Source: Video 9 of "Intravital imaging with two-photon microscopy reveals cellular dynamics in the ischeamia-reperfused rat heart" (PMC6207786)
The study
The authors use two-photon microscopy and a suction-based stabiliser to film the surface of the beating left ventricle in living, anaesthetised, ventilated rats, with and without ischaemia/reperfusion. A balloon in a suture loop around the left anterior descending coronary artery can be inflated remotely to close the artery and deflated to reopen it.

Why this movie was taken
It belongs to a pair (Videos 8 and 9) on the ischaemia/reperfusion protocol (5 min ischaemia) in a GFP-transgenic Lewis rat. Green is ubiquitously expressed GFP, showing cardiac myocytes; red is intravenous Texas Red-dextran, showing blood in the vessels. The yellow circle labelled 1 and its accumulating yellow trail are software overlays tracking one arbitrary point. Single view, acquired at 15 frames/s, stated to play in real time; no clock. Scale bar 100 µm. It is unsure which parts of the protocol the clip covers, and the paper is inconsistent about which of the pair carries the tracking.

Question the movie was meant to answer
How does the tissue move with the heartbeat, and do this movement and the blood signal change during the recording?

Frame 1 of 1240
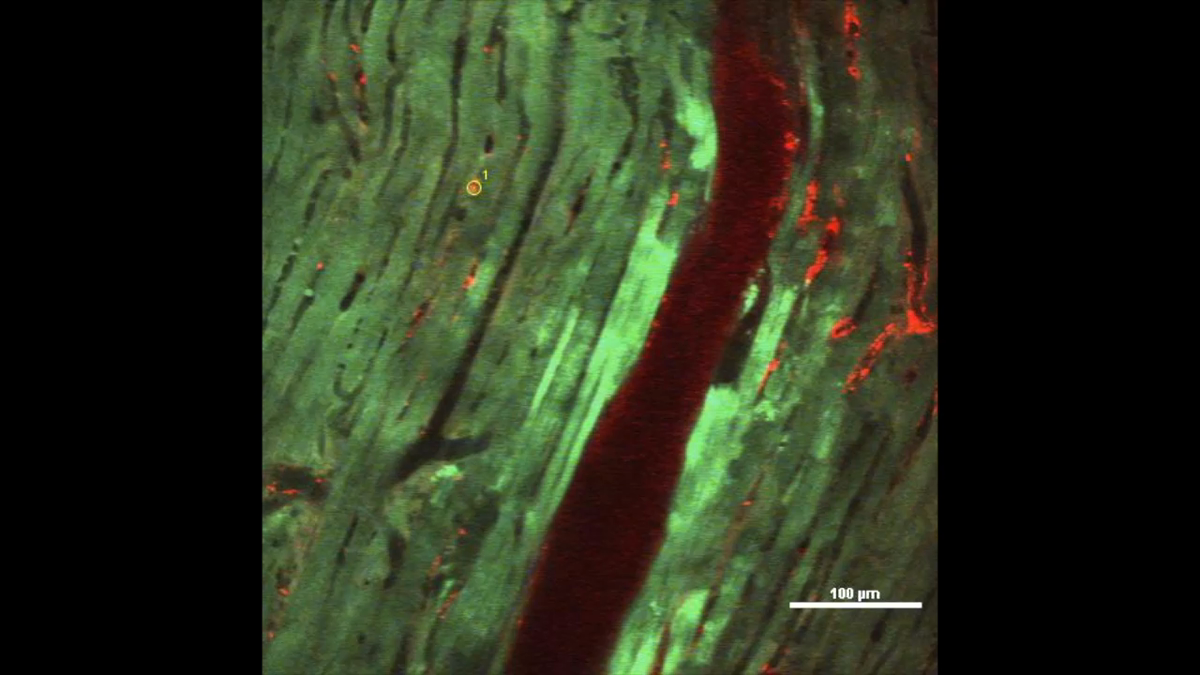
The outer wall of a living rat's left ventricle is in view. Long GFP-expressing myocytes lie side by side, with slender vascular spaces, many probably capillaries, running between them. A vessel roughly 45–70 µm wide crosses the muscle; its wide lumen and lack of an obvious thick muscular wall suggest a vein, but flow direction would be needed to confirm this. Some myocytes beside it carry much more GFP than others, probably reflecting uneven expression rather than different activity.

With each beat, calcium release shortens these coupled cells together, deforming the wall and squeezing its vessels, while relaxation lets the capillaries refill. Rat hearts normally beat about five to seven times per second, so 15 frames/s captures only two or three points per cycle. Closing the coronary artery cuts oxygen delivery, and ischaemic myocardium elsewhere loses shortening within seconds to a minute; reperfusion restores flow, often before full contraction.

Now the large lumen holds a dim but continuous dextran signal, so it contains labelled plasma, while many narrower channels, including a branched one, look almost empty of dextran. Concentrated dextran spots along vessel walls are probably adherent or taken up by cells. The fibres and the upper part of the vein-like vessel are bent together, so the wall was probably moving while the frame was scanned line by line; one frame cannot establish cardiac phase, flow or ischaemia.

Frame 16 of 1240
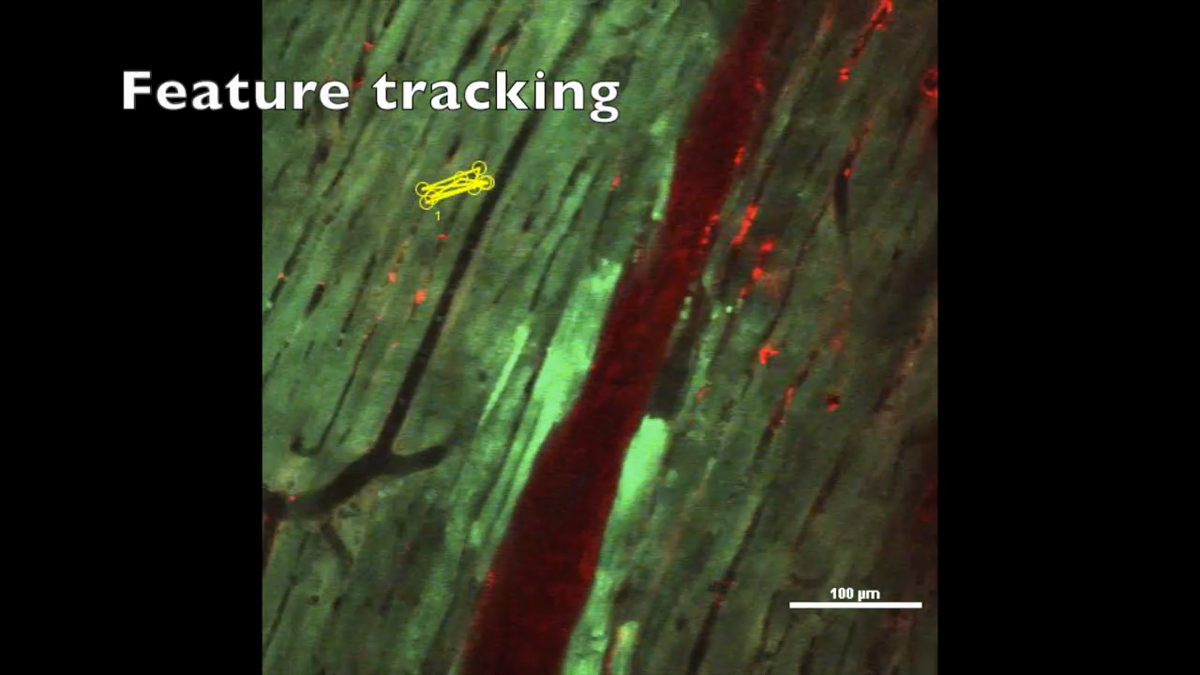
The ventricular wall is beating and returning to nearly the same place each time. The tracked point swings repeatedly back and forth in about 0.5 s over roughly 50 µm, with no clear drift. Its path crosses the local fibre axis obliquely, at about 40–50°, so it probably records the ventricle's twist and translation, perhaps with some breathing, more than these myocytes' own shortening. Movement alone therefore cannot exclude ischaemia, because intact neighbouring muscle can pull a weak segment along.

The vein-like vessel's transient kinks, and the matching bends in the fibres, probably come from the wall moving during each line-by-line scan.

The dextran spots travel with the muscle, supporting attachment or uptake; some vanish and return, consistent with motion through the focal plane. The large lumen stays labelled and the branched channel stays dark, so it may be unperfused or lymphatic. No lasting perfusion change is evident.

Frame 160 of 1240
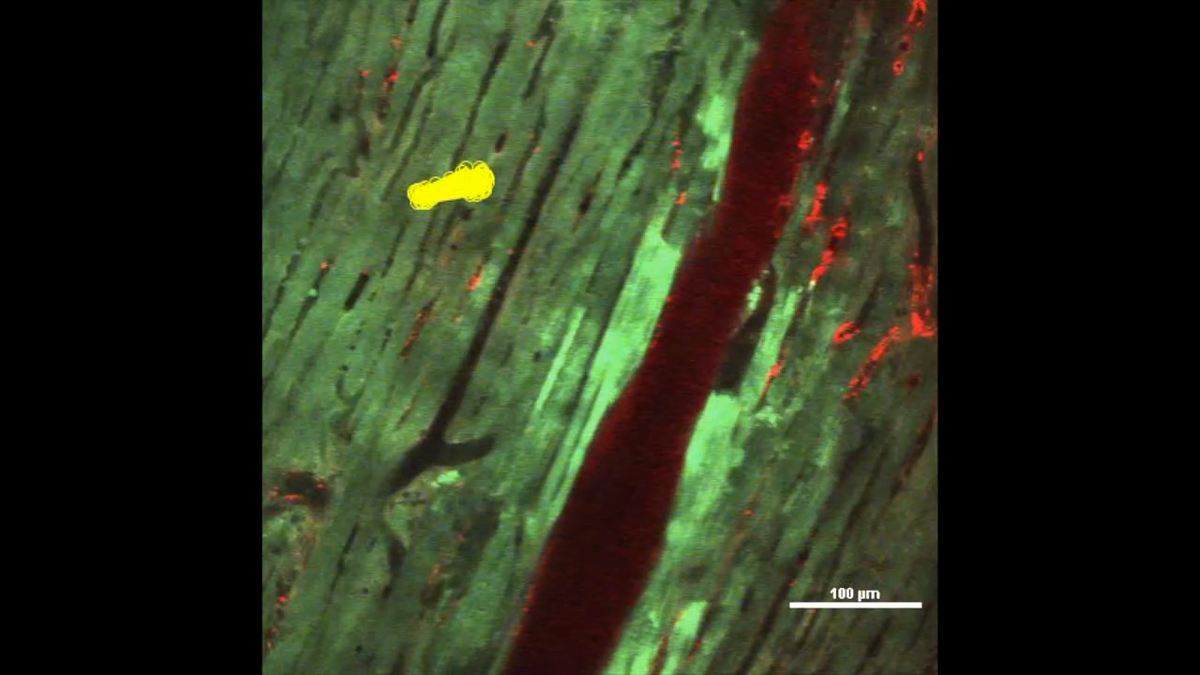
The ventricular wall keeps beating along one stereotyped path. About 5 s of motion has filled the tracked point's trail into a compact band, still only about 50–60 µm long and without progressive drift. The coupled myocytes are therefore still receiving regular activation somewhere in the ventricle, and the tethered wall springs back after each beat. Since the path combines movement across and along the fibres, and neighbouring cells share it, it says little about shortening at this spot.

Motion also has a depth component: at one extreme of the swing the branched channel loses its lower trunk while a dextran-spotted patch beside it enters the plane, and this reverses at the other. The changing spot pattern is thus mostly different tissue being sampled, not new uptake.

The vein-like vessel keeps its width, but its dextran looks slightly dimmer and less mottled than before, even when the wall returns to a similar position. Altered flow, red-cell packing or depth could explain this; it is too small to indicate coronary closure. The branched channel remains unlabelled.

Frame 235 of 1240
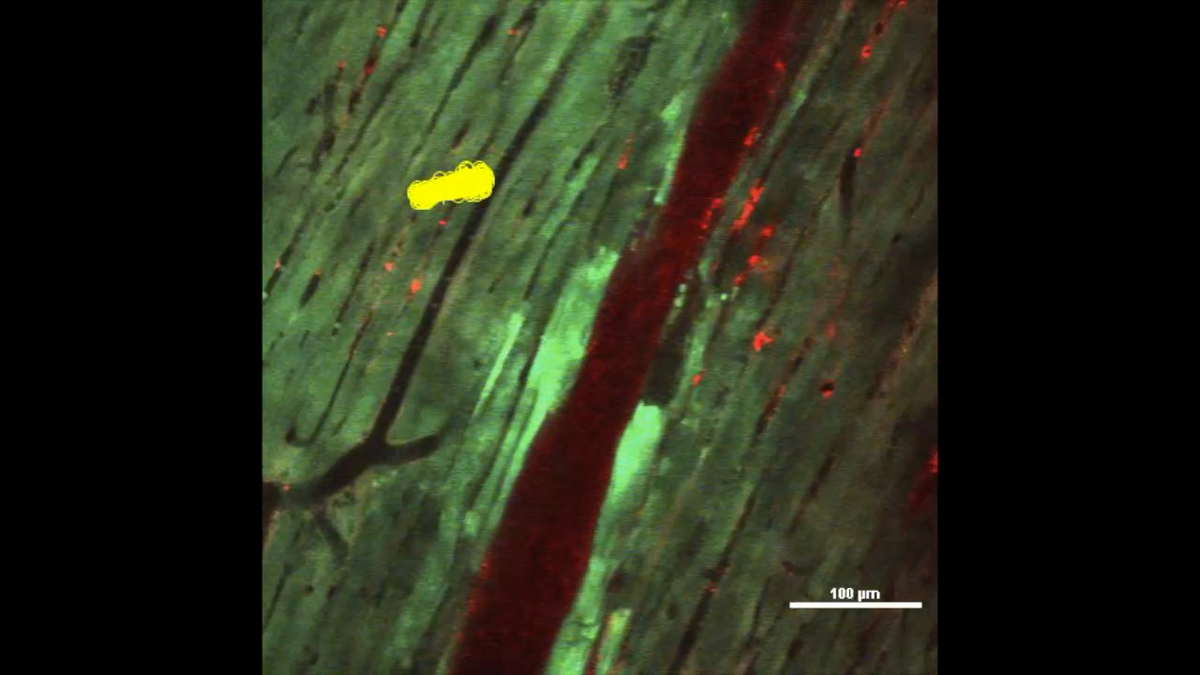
The wall goes on beating without drift: over these 2–3 s the tracked point adds almost nothing to its trail, so each beat still ends in nearly the same recoil. The muscle now sits near the opposite extreme of its swing, shifted roughly 40 µm across the fibres and 30 µm along them, with no sign of the progressive bulging or lost motion that might suggest developing ischaemia.

The vein-like vessel looks narrower here, but it narrows and widens repeatedly with the wall's position. Cyclic squeezing by the myocytes could do this, as could an optical section off its widest plane. Its lumen is again mottled with dextran. The slight dimming I noted at frame 160 therefore probably reflected beat phase or depth, not falling flow.

At this phase the branched channel's trunk is in plane, running toward the dark, dextran-spotted patch seen earlier. It probably joins that patch, but its lumen stays largely unlabelled, so an underperfused vessel and a lymphatic both remain possible.

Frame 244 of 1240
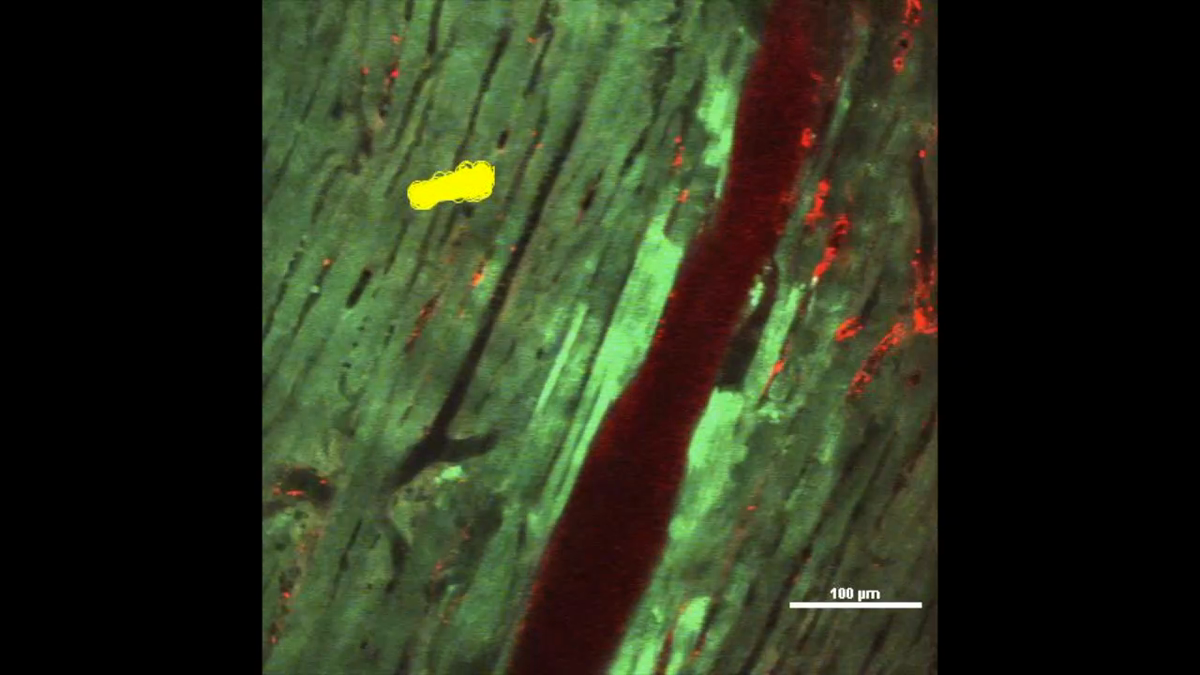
The ventricular wall completes more of its cardiac excursions in this 0.3 s: the muscle swings about 50 µm, obliquely to the fibres but more across than along them, recoils, then swings out again. Matching positions recur after six frames, about 0.2 s because each acquired frame is shown roughly twice. That is close to one beat at about 320–340 per minute, an ordinary rate for an anaesthetised rat.

Each outward swing brings the same chain of dextran deposits beside the vein-like vessel into view, and takes the lower trunk of the branched channel out. The focal plane is therefore revisiting two tissue layers, not recording new leakage or filling.

The vessel's lumen is darker and smoother at this extreme and brighter and more mottled at the other, which supports a phase or depth effect over falling perfusion. Beside the same bright myocyte its width cycles only between about 48 and 57 µm, which slight squeezing or an off-centre optical section could equally give. No onset of ischaemia or reperfusion is evident.

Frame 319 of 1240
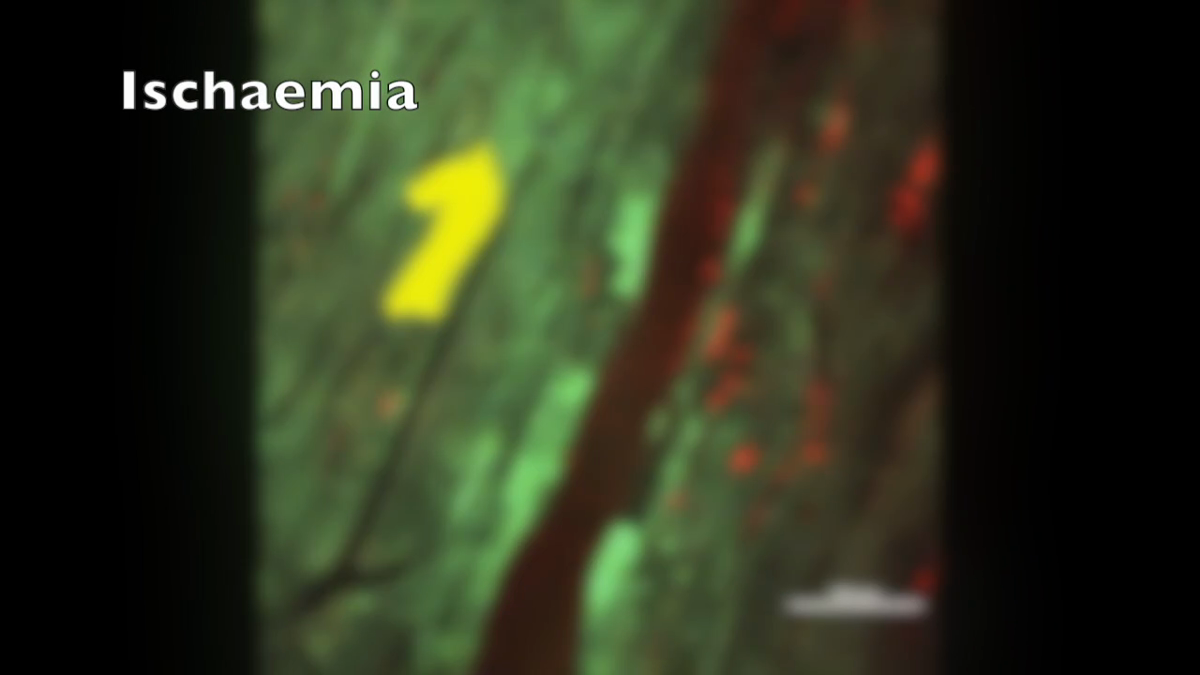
The ventricular wall has been carried into a new position, and the on-frame title says the muscle is now ischaemic, so the recording so far was probably baseline. Until shortly before this transition the wall kept its usual swing. Now the myocytes, vein-like vessel and branched channel all sit about 90–120 µm away, mostly along the fibres, and the tracked point's trail has gained a long limb beside its old cross-fibre band.

A shift this uniform, larger than a normal beat, fits bulk displacement. The blurred edit hides how it developed, but the companion clip of this field (Video 8), which opens on the same last baseline frames, shows the wall sliding about 60 µm this way over some 7 s while the balloon is captioned as inflating. Tugging by the suture loop is therefore the likeliest cause; stretch of weakened, oxygen-starved muscle could add to it.

The vessel still holds dim dextran, which does not prove flow because stagnant plasma stays labelled too. The title's blur prevents judging capillary filling or finer change here.

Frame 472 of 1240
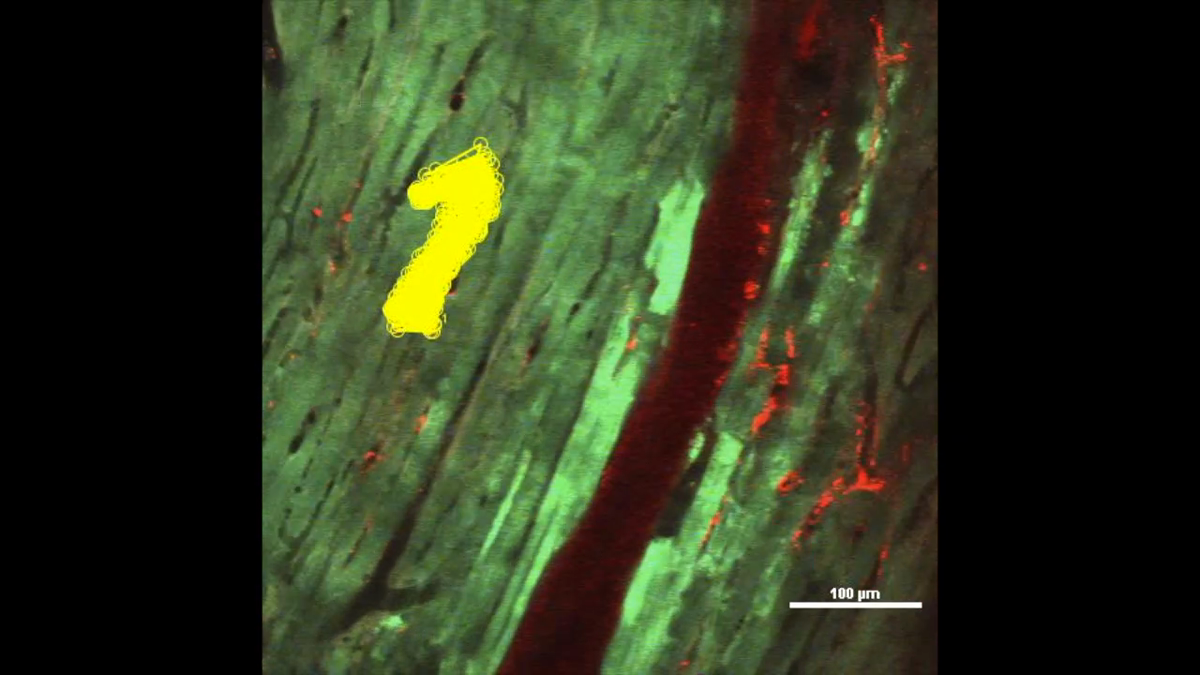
The ischaemic wall holds its displaced position and swings less with each beat. Its main excursion is now about 30 µm, against about 55 µm at baseline; the component across the fibres falls from roughly 45 to 30 µm, and the component along them falls further. The fall is repeated over many beats and shared by muscle on both sides of the vein-like vessel, so it is not one unlucky phase. The trail gains about 15 µm at its far end, as the muscle creeps along the fibres.

In other studies, oxygen-starved myocytes accumulate phosphate and protons that weaken their myofilaments within seconds. That could explain the smaller swing, but balloon tension restraining the wall would look similar, and some remaining motion may be passive pulling by neighbouring muscle. Displacement cannot separate these.

The vein-like vessel stays open with dim dextran, and the small channels remain largely unlabelled, so stopped flow is not demonstrated. The myocytes keep their GFP, giving no sign of membrane rupture.

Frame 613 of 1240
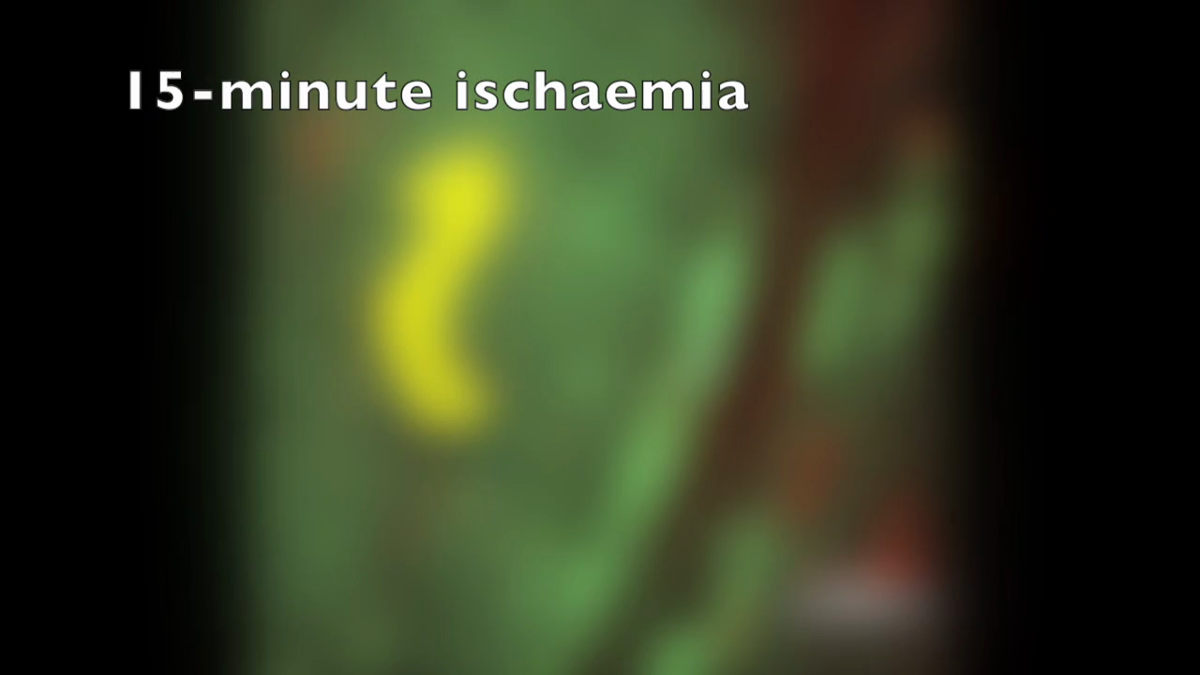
The ischaemic wall is still being moved by the beating ventricle. Over these 4–5 s the myocytes swing about 30 µm and return, mainly across their fibres, and other tissue enters the plane beside the vein-like vessel. The excursion stays well below the baseline 55 µm but does not shrink further, so whatever limits it, weakened myofilaments or loop tension, was already in place. Neighbouring muscle could drive what remains.

Compared at the same phase, muscle and branched channel also creep about 10 µm along the fibres, probably through slow stretch or settling in the loop.

The title now marks 15 min of ischaemia, and a blurred cut hides the interval. The companion clip captions the same stage 5-min ischaemia, as the stated protocol does, so 15 is probably a labelling error. Across the cut, myocytes and dextran deposits have moved a further 60 µm or so, about equally along and across the fibres. Their shared shift favours bulk displacement over local contracture, but the blur hides shortening, vessel width and perfusion here.

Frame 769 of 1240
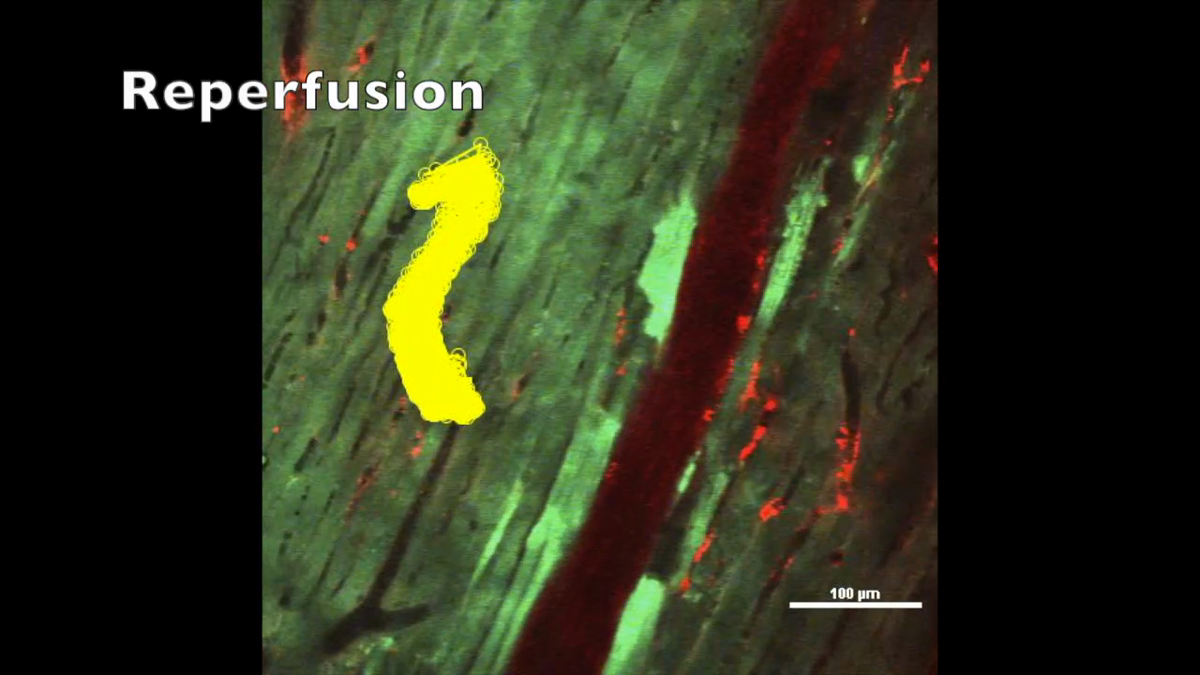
The ventricular wall now passes from late ischaemia into what the title calls reperfusion, but the muscle shows no abrupt response. It first holds its most displaced position for a second or two. Then the myocytes, vein-like vessel and dextran deposits creep together, roughly 40–50 µm obliquely to the fibres, back toward where they came from. The trail barely grows, so the tracked point is probably retracing earlier ground. Much of this shift precedes the title, but the companion clip captions these same frames as balloon deflation from soon after the cut. A slackening loop therefore fits better than a response of the muscle to returning blood.

The wall still swings about 25–30 µm with the beat, about half its baseline excursion. Weak, energy-starved myofilaments could explain that, but loop tension remains possible.

The vein-like vessel keeps its width and dim dextran, and the narrow channels, including the branched one, remain largely unlabelled. No wave of refilling is visible. Elsewhere, reopened flow restores ATP synthesis but can overload myocytes with calcium (PMC12325465) and leave them stunned; retained GFP gives no sign yet of widespread membrane rupture.

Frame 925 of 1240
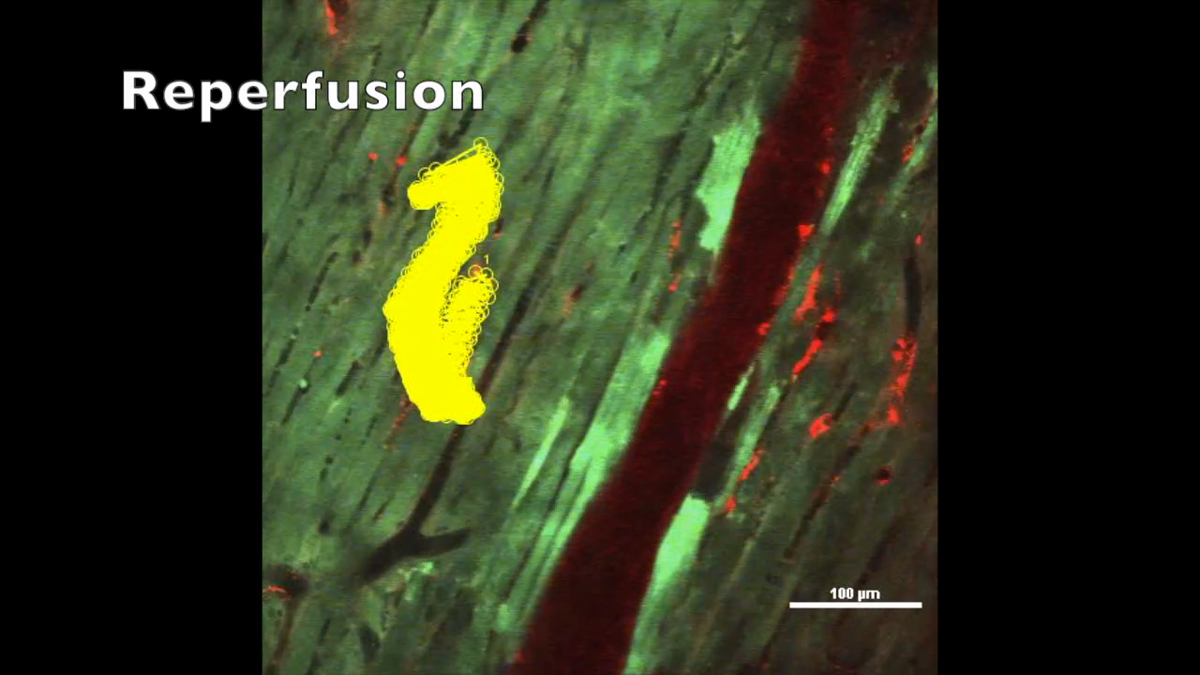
The reperfused wall is moving back toward its pre-ischaemic position. Over about 5 s the myocytes, vein-like vessel, branched channel and dextran deposits travel together by roughly 60–70 µm, almost entirely along the fibres. The tracked point lays a new limb beside the ischaemic one and toward its baseline band. The reversal is steady, at about 10–15 µm per second, and shared by all tissue in view, which fits the balloon loop slackening and releasing the tethered epicardium. Recovering myocyte tension could contribute but cannot be separated from it.

The beat is still superimposed on this return: the muscle swings about 30 µm, and an L-shaped dextran deposit enters and leaves the plane. That is no larger than during ischaemia, so returning blood has not yet restored the wall's excursion, and passive pulling is still possible.

The vein-like vessel shows no surge of dextran or lasting change in width. The branched channel also stays dark, but it was dark at baseline, so this is not evidence of no-reflow. In reperfused mouse hearts, large vessels can carry flow while platelets and neutrophils block downstream capillaries (PMC6803816); these frames cannot test it.

